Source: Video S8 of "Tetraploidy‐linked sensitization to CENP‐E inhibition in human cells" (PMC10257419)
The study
The authors compare how human cell lines with different numbers of chromosome sets (haploid, diploid, tetraploid) respond to anti-mitotic drugs, including inhibitors of the mitotic kinesin CENP-E and the microtubule-stabilising drug paclitaxel.

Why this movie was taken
It is part of the live imaging of paclitaxel-treated cells. Diploid HAP1 cells expressing histone H2B-EGFP and tetraploid HAP1 cells expressing histone H2B-mCherry were mixed 1:1, given 10 nM paclitaxel according to the text, and imaged live; the first mitosis after drug addition was analysed. This movie shows the tetraploid H2B-mCherry cells. H2B marks chromatin, shown here in greyscale, bright on black, in a single panel. Each frame is a maximum projection of widefield fluorescence (20x objective). 121 frames, played at 1500x real time; the frame interval is not stated and no clock is printed. Scale bar 10 µm.

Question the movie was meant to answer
How do the chromosomes of a tetraploid cell behave over time in paclitaxel, and what becomes of the cell?

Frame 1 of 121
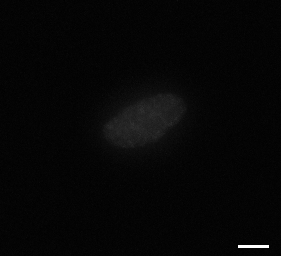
This tetraploid HAP1 cell is in interphase, with its four chromosome sets still decondensed inside one intact nucleus. H2B-mCherry, built into nucleosomes, fills a smooth-edged oval roughly 28 by 14 µm with fine mottling and a few denser patches, probably heterochromatin. No separate chromosomes can be made out. The signal is faint because the chromatin is spread through a large, flattened volume; condensation should concentrate it. The cell may be in G2, but H2B alone cannot show that.

Normally, chromosomes condense on mitotic entry, the nuclear envelope breaks down, and dynamic microtubules from two spindle poles capture the kinetochores and align them at a metaphase plate. Unattached kinetochores keep the spindle assembly checkpoint active, which restrains APC/C and so delays anaphase. Paclitaxel binds β-tubulin along the microtubule lattice and damps its dynamics. In other human cells, nanomolar doses often produce multipolar spindles and chromosome missegregation, with or without a long arrest. A tetraploid cell has twice the diploid number of kinetochores to attach, and may carry extra centrosomes, which this marker cannot reveal.

The experiment asks whether this cell can align and divide that chromosome load, or instead arrests, missegregates, slips out of mitosis or dies. The intact interphase nucleus gives the starting point.

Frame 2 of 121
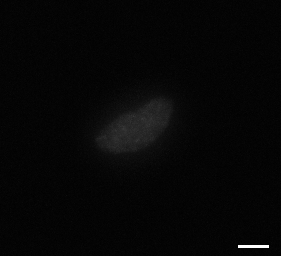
The cell is still in interphase, and its cytoskeleton is probably moving and bending the nucleus. The H2B-mCherry chromatin has shifted by roughly 3 µm and turned slightly. Its outline has gone from a fairly regular oval to one with a shallow concavity along one long side and a narrower end. The nucleus stays a single body of about the same length, so this looks like deformation rather than breakup.

Interphase nuclei are coupled to actin and microtubules through LINC complexes, so cell movement or uneven actomyosin tension could do this. Microtubules stabilised by paclitaxel might also press on the envelope, but one step without an untreated cell cannot show that.

The chromatin is about 13% brighter on average, but its area has shrunk by about 11%, so the same histones are probably just spread over a smaller, thicker nucleus. The mottling is no coarser and no threads appear. Condensation is therefore not yet evident, and the drug's effect on the spindle has still to be tested.

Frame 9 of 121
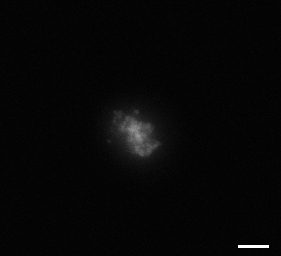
The cell has entered mitosis, so its nucleus in the first frames was probably in late G2. The nucleus first shortened from about 28 to 20 µm and became rounder, as expected when an adherent cell loosens its adhesions and rounds up for division. Its outline then turned lobed and, within one frame step, gave way to a ragged cluster of condensed chromosomes. That abrupt loss of the smooth boundary marks nuclear envelope breakdown, although H2B does not label the envelope itself. H2B-mCherry is brighter because condensin-driven compaction, and the gathering of chromosomes, pack the same histones into less space.

The chromosomes now form an irregular mass with a dense centre, plus a small group at one end and at least two outliers. Microtubules are therefore probably already moving chromosomes, but alignment is incomplete. This could be ordinary prometaphase; whether the stragglers persist will show if paclitaxel is impairing congression. Kinetochores on such outliers would probably keep the checkpoint active.

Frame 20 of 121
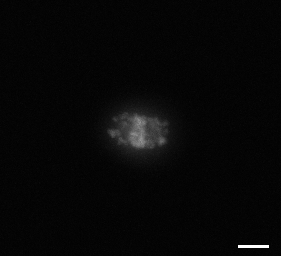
The cell has built a spindle that aligns some of its chromosomes but leaves many of them unaligned. Soon after the last note, H2B-mCherry chromatin sorted into a central bar flanked by two arcs, each curving around a darker space. The bar is probably a partial metaphase plate seen edge-on, and the spaces probably hold microtubule asters, with chromosomes gathered on their far, pole-side edges. Multiple poles could also give this pattern in projection; H2B alone cannot distinguish the two.

The bar has since grown from roughly 3.5 by 7 to 5 by 10 µm, through added chromosomes, looser packing or tilt. The whole array also rocked, its long axis swinging about 15° one way and then about 20° back, so the spindle or the rounded cell is not held firmly in place.

The outer clusters shift between frames yet never clear, 12 frames after envelope breakdown. In the study's DMSO-treated tetraploid movie, played at the same speed, the chromosomes form a compact plate one frame after breakdown and separate about five frames after it. If the frame spacing matches, this scatter is no ordinary prometaphase, and paclitaxel probably hinders congression by damping microtubule dynamics or supporting extra asters. The bar has not split into separating sets, so there is no sign of anaphase. Poorly attached kinetochores on the scattered chromosomes probably sustain the checkpoint.

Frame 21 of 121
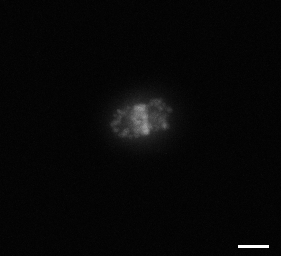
The cell is still in mitosis with only part of its chromosome load aligned, and the whole chromosome array has moved and turned together. The partial plate has shifted by about 4 µm, some eight times the usual step, while one outer cluster has moved farther than the other, tilting the long axis by roughly 15–20°. The plate leans with it, so the aligned and unaligned chromosomes are probably held in one connected spindle. Dynein at the cortex pulling on astral microtubules could rotate that spindle, but the rounded, loosely attached cell could also have rolled or drifted; H2B shows neither the cortex nor the microtubules. A jump of the microscope stage could add to the shift, but could not turn the array.

The turn is no larger than the rocking of the previous few frames, so it is probably more of the same. The plate stays about 5 by 10 µm with a somewhat sharper edge, probably from the new viewing angle or slight tightening. Small chromosome clumps still ring the darker spaces on both sides, so this step brings no clear gain in congression. The plate has not split, consistent with a checkpoint still holding off anaphase.

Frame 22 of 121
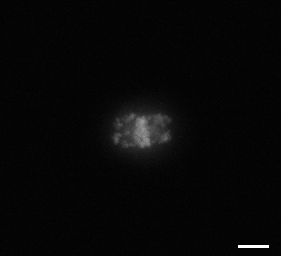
The cell remains in mitosis with a partial plate, and its chromosome array has moved back, returning to within about 1 µm of where it lay two frames ago and undoing about half of the last tilt. The plate has again shifted by about 4 µm, with the two outer groups moving unequally, and the long axis has turned back by roughly 10°. A partial reversal like this, after the earlier swings, fits rocking better than steady rotation toward a fixed orientation; fluctuating cortical dynein pull or rolling of the loosely attached cell could cause it. An exact out-and-back shift could also be a brief jump of the stage, so the turning is the safer evidence of biology. Plate and outer chromosomes still turn together, which again suggests one connected spindle.

The outer chromosomes now sit in separate clumps, with gaps where the arcs had looked more continuous at both ends. They have probably shifted around the spindle poles or are being seen from a new angle, since the plate has not clearly gained chromosomes and remains about 4–5 by 10 µm. The plate has not split, so the checkpoint is probably still active.

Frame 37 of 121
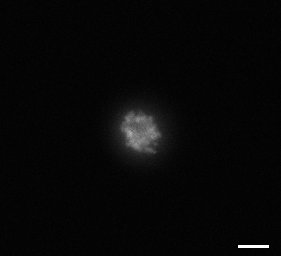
The cell is still in mitosis with condensed, unseparated chromosomes, and its spindle has probably tipped so that we now look closer to down its pole-to-pole axis. H2B-mCherry held the bar-and-two-ends pattern at first, with the bar broadening. The array then swung obliquely and, within a few frames, foreshortened from about 19 by 11 µm to a rough disc about 13 µm across. The disc is only slightly wider than the plate was long, as expected if plate and polar chromosomes now overlap in projection. Its dimmer centre and brighter rim fit a face-on plate whose chromosomes ring the spindle microtubules.

The disc then kept changing outline, briefly lengthening, so the spindle or whole rounded cell is probably still tumbling, beyond the earlier rocking. Spindle shortening or collapse could also compact the array, and projection cannot exclude it. Apparent clearing of the outer clumps therefore is not evidence of alignment. No separating sets appear, consistent with continued checkpoint arrest, although this view would partly hide an early split.

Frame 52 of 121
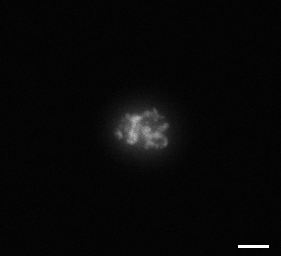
The cell is still in mitosis with many chromosomes unaligned, and its array has opened up in a way that now favours a multipolar spindle. H2B-mCherry stayed a compact, shifting disc for most of this interval. Clumps then emerged at one edge, and within a few frames the array spread to about 17 by 13 µm. A bright bar about 9 µm long reappeared, close to the earlier plate's length, so the spindle has probably tipped back toward a side view. This weakens the idea that it had collapsed, and shows that the disc hid persistent scatter.

On one side of the bar, branching chromosomes surround at least two darker spaces, one almost ringed; a few clumps lie on the other side. Separate asters could occupy these spaces, since paclitaxel can stabilise extra poles, but H2B cannot show them.

A dark gap now separates the bar from part of the branched group. This could be the start of uneven, multipolar anaphase, or just the new view; only continued separation would distinguish them.

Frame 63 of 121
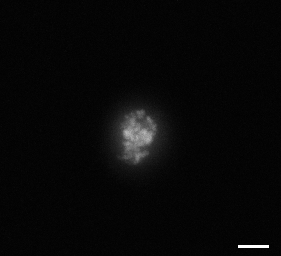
The cell is still held in mitosis, and the gap seen in the last note was not the start of anaphase. Within two frames the separated groups rejoined into a single array instead of moving apart, so that gap was probably a product of viewing angle or chromosome movement.

As they rejoined, the H2B-mCherry chromatin briefly formed three bright arms meeting at a centre, with dimmer clumps between them. A tripolar spindle would give this shape, each arm being a plate shared by two poles and the clumps being chromosomes left near those poles. This strengthens the multipolar reading, although a tilted, disordered bipolar spindle could resemble it for a moment.

The array then packed into a shifting, rounded mass and has now lengthened to about 18 by 12 µm, roughly perpendicular to its earlier long axis. A dense middle band with looser clumps at both ends suggests that the spindle is still tumbling and many chromosomes remain unaligned, probably keeping the checkpoint active. The chromosomes stay condensed, with no sign of slippage or death.

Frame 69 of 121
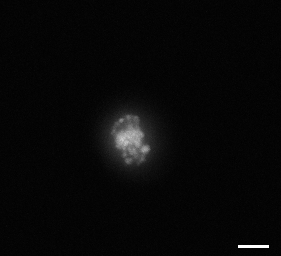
The cell is still arrested with a partial plate and chromosomes stranded on both sides of it, roughly 60 frames after nuclear envelope breakdown. The H2B-mCherry band first blurred into a broad mass, then tightened to about 9 by 6-7 µm, while the clumps at one end swung from one side of the long axis to the other, consistent with continued rocking or tumbling.

One end is now an arc of separate clumps around a darker space and the other a looser cluster, much like the early bar flanked by arcs. Two asters, with chromosomes held on their pole-side edges, would explain this; it tempers the multipolar reading of the last two notes, although extra poles could be hidden in projection.

A clump about 3 µm across has emerged beside the band over the last three frames. It probably contains several chromosomes that left the plate or rotated into view. Because only this clump stands apart, it does not suggest anaphase. Faulty attachments probably keep the checkpoint active.

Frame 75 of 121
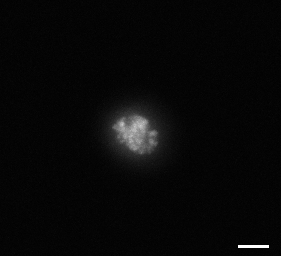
The cell is still arrested in mitosis, and its spindle has probably tumbled again without aligning more chromosomes. The partial plate held for one more frame; then the H2B-mCherry array shortened and the plate blurred into a broad, angular mass, as expected if it tipped away from edge-on and overlapped the polar chromosomes. The clump beside the plate was drawn back into or hidden by the array within two frames, so it was not the start of segregation.

The array is now about 14 by 13 µm. A broad central mass lies roughly across the earlier plate's direction, flanked by a compact clump on one side and, on the other, an arc of small clumps beyond a narrow dark gap. This could be the same plate and polar groups seen after rotation, or plates meeting in a multipolar spindle; projection leaves both open. The arc has stayed beside the mass for about four frames without moving steadily away, so there is no anaphase. The chromosomes remain condensed, which argues against slippage so far.

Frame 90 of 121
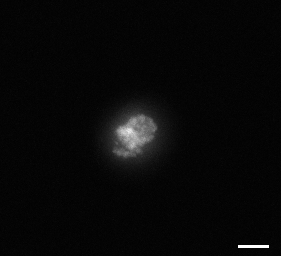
The cell has most probably built a multipolar spindle, and this interval gives the clearest evidence so far. Its H2B-mCherry chromosomes resolved into two straight bars, each about 10 µm long, which met at one end in a V with scattered clumps outside each arm. Each bar is probably a metaphase plate seen edge-on. One pole between the arms and one beyond each would give this shape, with unaligned chromosomes near the outer poles. A single bent plate is possible but fits two straight arms less well.

Frame 69's two-pole view may have hidden a second plate, or the spindle may have gained a pole since. In CENP-W-depleted HeLa cells, spindles that begin bipolar can fragment into multipolar ones (PMC4198083); without a pole marker this movie cannot say which happened here.

The bars were not anaphase sets: they stayed joined at the base, then broadened and merged within a few frames. The array now shows a rounded, dimmer-centred disc overlapping a brighter band, as expected if the spindle tumbled and turned one plate toward face-on. A strand of clumps still lies beyond the band. These stragglers probably keep the checkpoint active, and the chromosomes remain condensed, without clear segregation.

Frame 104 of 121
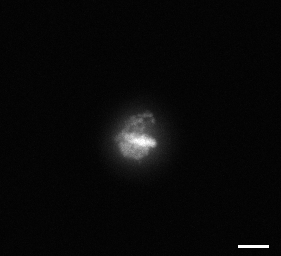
The cell is still arrested, roughly 95 frames after nuclear envelope breakdown, and its chromosomes probably occupy at least two plates set at an angle in a multipolar spindle. After several frames as a rounded mass, the H2B-mCherry chromatin resolved into a bright bar beside a broad, dimmer disc, with separate clumps beyond the bar. An edge-on plate joined to a more face-on one would look like this, supporting the last note's reading. The disc could instead be chromosomes gathered around one pole.

The disc next appeared on the opposite side of the bar, so the spindle has probably tumbled again. In between, two rounded masses lay end to end, but they did not move apart, which argues against anaphase.

The bar, about 10 µm long, now overlaps a disc of similar width, while a loose group of chromosomes remains on its other side. These stragglers probably still sustain the checkpoint; the chromosomes remain condensed, with no slippage or fragmentation.

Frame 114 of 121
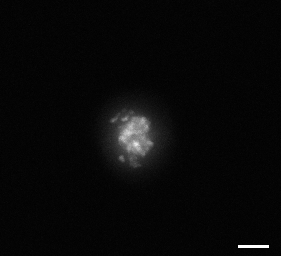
The cell is still arrested, about 105 frames after nuclear envelope breakdown, and its spindle again looks multipolar. The H2B-mCherry bar and its adjoining disc held for a few frames. A bar about 10 µm long then appeared at a steep angle to the first, with a fan of chromatin at its base, and the fan resolved into a second arm, making a V. Two plates sharing a pole between the arms would explain this and make the disc more likely a tilted second plate than chromosomes clustered around a pole.

The arms have now blurred into a mottled, gapped mass, with separate clumps at both ends that probably still sustain the checkpoint. The spindle may have tumbled again, or the plates may be loosening. Elsewhere, long arrest with aligned chromosomes can pull sister chromatids apart (cohesion fatigue), but taxol suppressed this in HeLa cells by damping the pull of the microtubules; plates there still broke down later, which the authors put down to taxol's effect on the spindle (PMC3149067). A failing spindle is therefore the likelier cause if the loosening is real, though H2B cannot resolve sisters here. Early disordered segregation is also possible, though no sets have moved steadily apart and the chromosomes remain condensed.

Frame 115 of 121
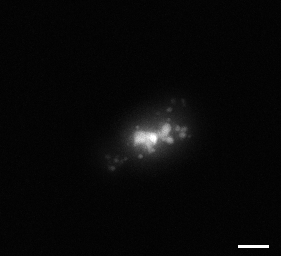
The cell has most probably died in mitosis, without first dividing or forming interphase nuclei. Within one frame step, the mottled H2B-mCherry chromosome array collapsed into a few smooth, compact masses, the brightest about 8 by 5 µm, and many round globules of different sizes scattered across roughly 30 µm, compared with about 19 µm before. Such hypercondensed, fragmented chromatin is typical of apoptosis. Membrane blebbing probably carried the fragments outward, although H2B does not show the membrane.

In other cells, long checkpoint arrest lets Mcl-1 decline until mitochondria release cytochrome c and caspases fire. That switch-like activation would suit the abrupt change after about 105 frames of arrest, but no caspase or mitochondrial marker confirms it here.

Multipolar anaphase or slippage into micronuclei could also scatter chromatin, but both fit less well: no ordered sets separated, and the chromatin became denser rather than decondensing. The looser array in the previous frame may have reflected the onset of death rather than early segregation.

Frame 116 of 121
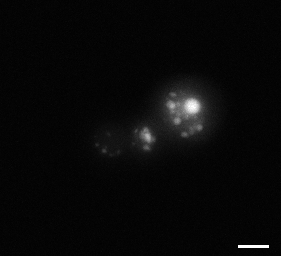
The dying cell is now breaking into apoptotic bodies, which supports the last note's reading of death in mitosis. Within one frame step the scattered H2B-mCherry fragments regrouped into three separate, very unequal groups spread over about 37 µm. The largest holds a smooth, very bright sphere about 5.5 µm across with smaller globules around it. The second, about 18 µm away, is a clump of dense pieces, and the third is only a loose ring of faint specks. Each group probably sits in its own membrane-bound bleb, though H2B does not show the membrane.

In other apoptotic cells, caspase-cleaved ROCK1 drives actomyosin contraction and blebbing, which would move chromatin this fast, while condensed chromatin rounds up into balls like this sphere. A three-way cytokinesis from the multipolar spindle could also make three groups, but the compact, fragmented chromatin shows no reforming nuclei and is shared far too unevenly to favour that.

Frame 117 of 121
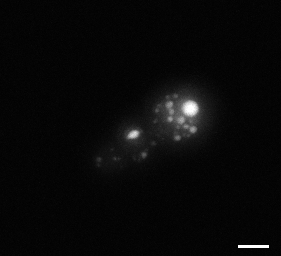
The dying cell is compacting its chromatin further, which strengthens the case for apoptosis. In one frame step the ragged H2B-mCherry clump in the second group has condensed into a smooth ellipsoid of about 4 by 3 µm, roughly 30% smaller in projected area and about 20% brighter at its peak, following the large sphere, which stays about 5.5 µm across. Around the sphere, chromatin that looked hazy or clustered now forms a dozen or more discrete globules. Reforming daughter nuclei or micronuclei should decondense and enlarge, so this change weakens the division and slippage alternatives.

In other apoptotic cells, caspase-activated DNase cuts chromatin between nucleosomes and the fragments collapse into dense balls; the same process is probably at work here.

The ellipsoid has moved about 4 µm, leaving a small globule behind, and faint specks now lie around and between the two smaller groups. The three groups are therefore less cleanly separated than the last note suggested, probably because the blebs holding them are still moving and have not all pinched off.

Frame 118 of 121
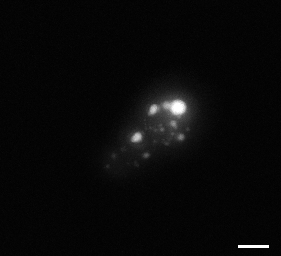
The dying cell is drawing its fragments back together, and some of its smaller chromatin pieces have probably clustered or fused into larger balls. The sphere and the ellipsoid are now about 16 µm apart, down from 20 µm, and the whole spread of H2B-mCherry has shrunk from about 36 to 32 µm. Blebs retracting under actomyosin contraction, or the cell corpse shrinking, could do this, so the second and third groups are probably still tethered to the first. This weakens the frame 116 reading that each group already sat in a separate apoptotic body.

A bright body about 3 µm across has appeared on the inner side of the sphere, with a dimmer one touching it, where several separate globules lay before. Coalescence fits, although blebs turning over could instead have stacked globules in projection. The sphere remains about 5.5 µm wide and dense, and nothing is decondensing, so there is still no sign of nuclei reforming.

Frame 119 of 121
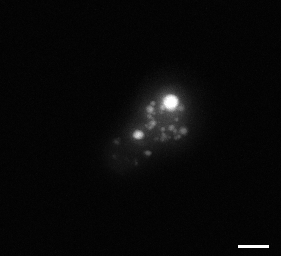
The dying cell is still churning and contracting, but its chromatin has not yet settled into a final set of apoptotic bodies. The bright body that lay on the inner side of the large sphere is gone; in its place, a chain of dimmer H2B-mCherry globules, each about 1-2 µm, runs toward the ellipsoid. Solid, fused chromatin would be unlikely to come apart within one frame, so the last note's coalescence was probably globules stacked in projection. More globules have also come into view in the middle of the corpse, as expected if blebs are turning over and spreading them out.

The sphere and the ellipsoid, now rounder, have moved closer again, from about 16 to 15 µm apart, and the whole spread has shrunk to about 29 µm. Continued retraction or shrinkage of a still-connected corpse would explain this. The large sphere stays dense and about 5 µm wide, so nothing suggests decondensation or a reforming nucleus.

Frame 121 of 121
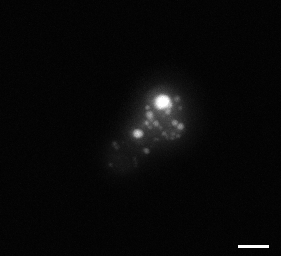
The dying cell is still shifting its chromatin fragments, but the violent rearrangement has slowed and its overall collapse seems to have paused. The dense sphere has moved toward the ellipsoid, closing their separation from about 15 to 13 µm, mostly in the last step. The faint outlying group has stayed put, however, and the total H2B-mCherry spread remains near 30 µm. The sphere's movement is therefore probably local bleb turnover or rolling, rather than continued shrinkage of the whole corpse. Many globules persist with similar sizes and only modest shifts, as expected if chromatin fragmentation is largely complete.

The movie ends with a compact sphere about 5 µm wide and no reforming nucleus. This tetraploid cell built a probably multipolar spindle, failed to align all its chromosomes, stayed in mitosis for about 105 frames and then most probably died by apoptosis without dividing. One treated cell cannot show how often this happens, or whether ploidy made it more likely.

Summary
Mitosis depends on dynamic microtubules attaching every kinetochore before the checkpoint releases anaphase; paclitaxel damps those dynamics. This cell began in interphase, with decondensed H2B-mCherry chromatin in one nucleus (frames 1-2). By frame 9 its chromosomes had condensed and lost the smooth nuclear boundary, indicating envelope breakdown. By frames 20-22 it had formed a partial plate flanked by chromosomes probably stranded near the poles. For about 105 frames the array rocked, tumbled and opened at times into three arms or V-shaped bars (before frames 63, 90 and 114), probably plates of a multipolar spindle. No sets moved steadily apart, and chromosomes stayed condensed, consistent with sustained checkpoint arrest. Between frames 114 and 115 the chromatin abruptly collapsed into dense masses and scattered globules, then rounded into a sphere and smaller balls by frame 121, most probably apoptosis. The frame interval is not given, so these durations cannot be converted to hours.

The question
The movie answers this clearly for chromosome behaviour and final fate, but only partly for mechanism. The chromosomes condensed and partly aligned, but many stayed off the plate (frames 9-75). They formed changing arrays until frame 114 without visible anaphase. The cell then most probably died in mitosis: frames 115-121 show dense, fragmented chromatin and no decondensing nuclei. A multipolar spindle is the best reading of the V shapes, and 10 nM paclitaxel does induce multipolar spindles in other human cells (PMC10602348). Without a microtubule or pole marker it remains an inference, as do checkpoint activity and caspase activation; nor can the movie show whether the spindle was multipolar from the start or gained a pole after its early two-pole look.

The study's companion movies, played at the same speed, put this in context. A DMSO-treated tetraploid cell aligned and entered anaphase about five frames after envelope breakdown, so the arrest here is not normal tetraploid mitosis if the frame spacing matches. A paclitaxel-treated diploid cell took about 27 frames, but gathered its chromosomes into one plate and split them into two sets. That contrast is suggestive, but with one cell per condition it cannot show that tetraploidy shaped the outcome.

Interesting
First, the plate coexisted with many chromosomes on both outer sides (frames 20-22). The CENP-E-inhibited tetraploid cell in the companion movie also strands clumps on both sides of a plate, but far fewer at that stage. Paclitaxel might impair CENP-E-driven congression, but the heavier scatter suggests something broader, such as extra asters trapping chromosomes. Confidence in the pattern is high, in the cause low. Imaging kinetochores, CENP-E and centrosomes, with untreated tetraploids, would test this.

Second, the array rocked and tumbled throughout arrest (frames 14-22, 37, 104). The CENP-E-inhibited tetraploid and the paclitaxel-treated diploid also turned between bar and disc views, so this is probably not special to paclitaxel or to tetraploidy. Spindle anchoring through astral microtubules and cortical dynein might be weak, or the whole rounded cell might roll. Confidence in reorientation is fairly high, in its source low. Membrane and tubulin markers in 3D, with dynein perturbation, would separate these.

Third, the array loosened at frame 114, just before death. Early caspase activity or a failing spindle might precede collapse, though projection could mimic loosening. Cohesion fatigue is less likely, because taxol suppresses it in HeLa cells (PMC3149067). Confidence is low. Tubulin and sister-kinetochore markers with a caspase reporter would show the order; caspase inhibition and Wapl depletion would test the causes.

